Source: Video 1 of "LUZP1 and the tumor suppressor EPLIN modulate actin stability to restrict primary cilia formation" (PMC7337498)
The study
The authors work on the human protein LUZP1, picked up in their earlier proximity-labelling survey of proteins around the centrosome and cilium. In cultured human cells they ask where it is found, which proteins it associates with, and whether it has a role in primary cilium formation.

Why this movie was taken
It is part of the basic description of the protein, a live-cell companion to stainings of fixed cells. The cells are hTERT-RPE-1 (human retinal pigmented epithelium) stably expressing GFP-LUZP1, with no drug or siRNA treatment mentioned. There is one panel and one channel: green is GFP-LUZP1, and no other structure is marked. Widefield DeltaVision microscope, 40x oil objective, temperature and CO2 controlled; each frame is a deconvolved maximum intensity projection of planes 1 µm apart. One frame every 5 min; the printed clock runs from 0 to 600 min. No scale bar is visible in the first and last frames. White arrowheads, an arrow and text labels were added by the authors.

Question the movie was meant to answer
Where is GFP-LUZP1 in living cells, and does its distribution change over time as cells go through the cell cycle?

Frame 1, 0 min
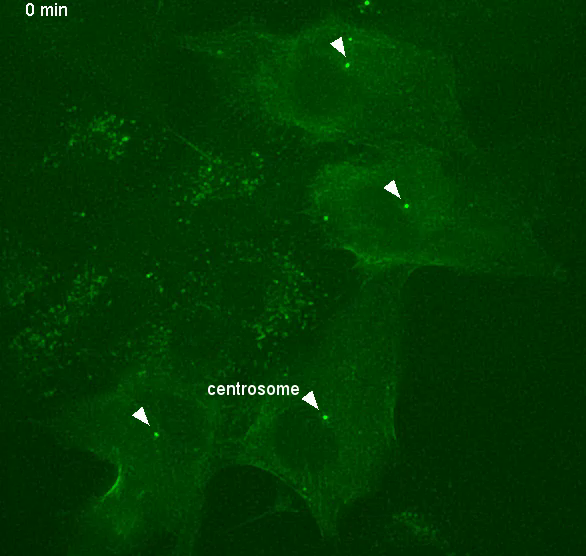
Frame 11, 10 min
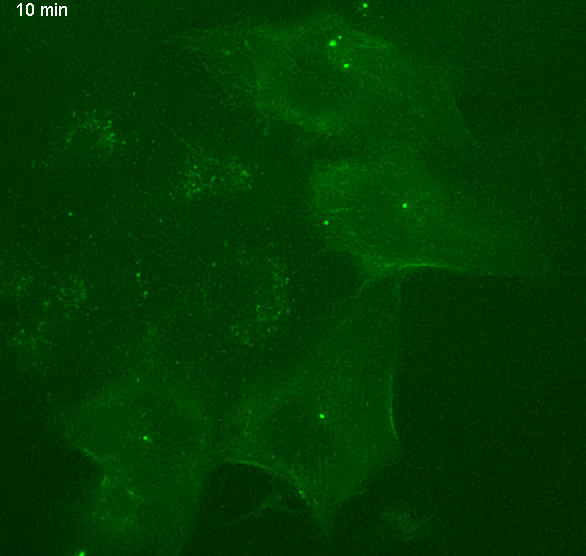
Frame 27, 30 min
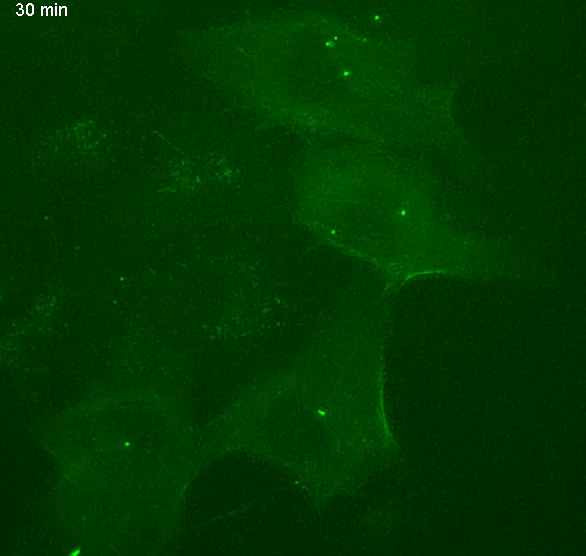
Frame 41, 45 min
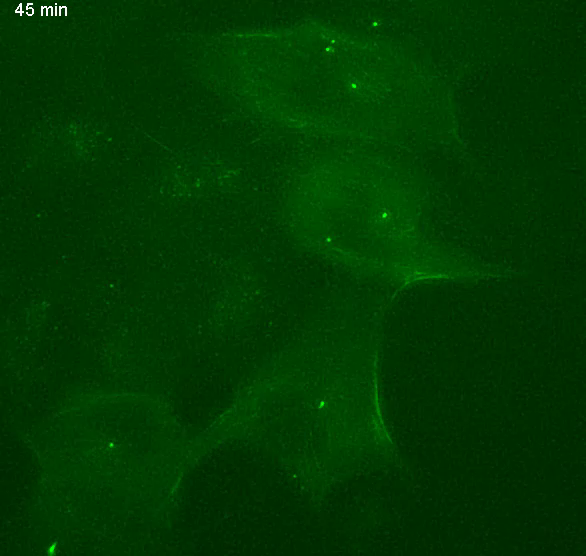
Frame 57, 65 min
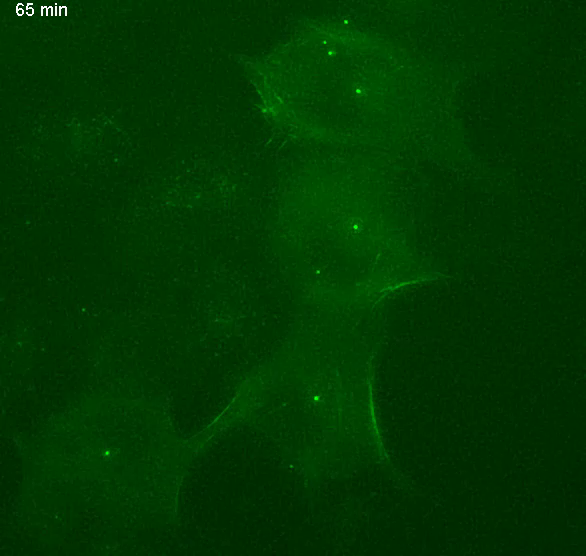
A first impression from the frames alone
A second, weaker LUZP1 body drifts in to the centrosome over about 5 h, nearly touches it, then drifts away again. Seen: the second spot can be followed almost throughout. Its spacing from the centrosome falls unevenly from roughly a nuclear diameter at 0 min to nearly touching at about 310 min. It then grows to about half the starting value by 500-600 min, with the spot lying on another side. The spot dims relative to the main focus, and the cell never rounds. This is too slow for one motor-driven run and does not look like spindle-pole separation. Known: in some cells the daughter centriole roams in G1, and in polarised epithelia a midbody remnant can approach the centrosome and favour primary cilium formation. Inference: the spot may be a roaming centriole with less LUZP1, an extra centrosome, or an inherited LUZP1-positive midbody remnant. The last is attractive because LUZP1 loads strongly on midbodies here, but nothing in the movie identifies the spot.

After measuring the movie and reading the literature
Fading extra LUZP1 dot passes the centrosome once
In one filmed cell a small extra dot in the LUZP1 channel wanders for ten hours, passes within about 2 micrometres of the centrosome once (as seen from above) and moves off, while losing about four fifths of its signal; what the dot is was not tested, and an inert leftover fits better than a travelling centriole.

What cannot be decided comes first. There is one channel, no centriole or midbody marker, only maximum projections and one cell. The identity of the spot, the cause of its movement and any function are untested.

What is seen is solid. In 1 cell a compact extra focus is detected at 120 of 121 time points. Its distance from the centrosome falls from 81 px to 6 px at 310 min and returns to about 47 px, about 27, 2 and 15 um if the published pixel size applies. The near contact is visible in raw crops. Only the 230-310 min approach is mainly movement of the spot; in the first 45 min the centrosome does the moving, and much of the late separation is again centrosome movement. The spot travels with its own cell: displacement correlation 0.65, higher than all 98 time-shifted controls. The pass does not repeat: the lower-right cell's side spot, tracked for 52 of 52 points, stays away from its centrosome. So this is 1 of 2 tracked side spots.

The spot loses about 81% of its signal. Checking only pixels outside the clipped core, the spot loses 82% and the centrosome 16%, so saturation does not create the difference. This favours an inert body over a centriole that exchanges LUZP1. It does not favour a midbody remnant in particular: the brightest granules in non-expressing neighbours lose the same fraction in the first hour (28% v 27%), so bleaching of any inert particle is enough, and the fresh midbody in this movie is much larger and brighter even three hours on.

Two further measurements weaken my reading. The centrosome looks double at 225-255 min, which would make the spot a third body, but it passes a strict elongation threshold at only 9 of 111 points (spot 0 of 50). And the spot begins nearly as bright as the centrosome. A stray centriole therefore keeps about 0.2; published splitting in RPE cells and published centriole speeds allow it.

The nearest paper opened describes remnants wandering on the cell surface for hours before degradation. What is left as new is a single unidentified body passing a centrosome. The source paper does not mention it: Figs 1-5, S1-S3 and the review history were checked, and the text uses the movie only for centrosome, actin and midbody. I score it low: a real but probably incidental pass, worth following only with centrin and midbody markers and z-stacks.

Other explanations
1) Separated daughter centriole with less LUZP1, about 0.2. For: compact, initially bright; transient splitting and rejoining is published in RPE cells; speed lies in the published centriole range. Against: steady loss not shared by the centrosome; no rejoining. The pair test is weak: the main focus is two-lobed at about 225-255 min, but with a stricter measure it exceeds ratio 1.4 in only 9 of 111 points and is single-looking in the rest (top cell 6 of 111, lower-right 11 of 49, the spot itself 0 of 50). So it sometimes looks double and the spot never does, but a replicated centrosome plus a stray centriole is not excluded.
2) Extra centrosome or PCM fragment, about 0.1. Untested: the cell does not divide.
3) Autofluorescent or lysosomal particle. I first rejected this because most granules fade early (91 peaks at 10 min, 23 at 60 min). The brightest-granule comparison (same fractional loss in the first hour) goes against that rejection. Still for a distinct object: the spot is brighter than any granule at 10 min (96.9 v 61.7) and remains trackable at 600 min, when it is barely above the granule maximum (17.8 v 16.2). The granule maximum may be a different granule at each time.
4) Debris or spot in another cell, low: inside the outline from 0 min, moves with the cell. Debris on top of the cell is not excluded.
5) Projection overlap: cannot be excluded, affects the 2 um minimum only.
6) Bleaching: sufficient for the fading if the body does not exchange LUZP1 and the centrosome does (inference); cytoplasmic signal falls 34.3 to 27.0.

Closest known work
Nearest: PMC7176721 (opened by search words): midbody remnants wander tethered at the cell surface for hours, then are engulfed and degraded (HeLa). Same: slow wandering and loss. Differs: verified remnants; no mention of LUZP1 found in the returned text. What is left as new is only that an unidentified LUZP1-channel body in RPE-1 passes a centrosome once and leaves.
PMC5918241 (opened): centriole pairs split and rejoin in interphase, also RPE; markers present, rejoining seen.
PMC7873843 (opened): model in polarised epithelia, remnant moves over the apical surface to the centrosome and licenses the cilium; ours leaves again and no cilium was scored.
PMC6639393 (opened): internalised midbodies move; some degraded in hours, 57% of 14 still seen after 16 h; HeLa fed purified midbodies.
PMC2893098 (opened): centrioles move at 0.13-0.35 um/min around cytokinesis.
PMC7363444 (opened): LUZP1 around both centrioles and at the midbody, lower at G2/M centrosomes; no remnant tracking in the passages read.
PMC8049182 (opened): LUZP1 loss raises centriole number. PMC7525647 (abstract only): possible remnant fates.

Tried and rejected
First tracker lost the spot at 70-235 min, replaced. Two-Gaussian fits returned no numbers; moments used instead, and the stricter version weakened the pair argument. Nucleus finder too weak (contrast 3-10 grey levels, circle visibly off), so spot-nucleus distances are not used. Fixed-radius track of the lower-right centrosome was lost after about 300 min as it dimmed and divided. "Granules fade, the spot does not" failed as a test. Searches did not return the original daughter-centriole roaming paper; known only as a reference in a check.

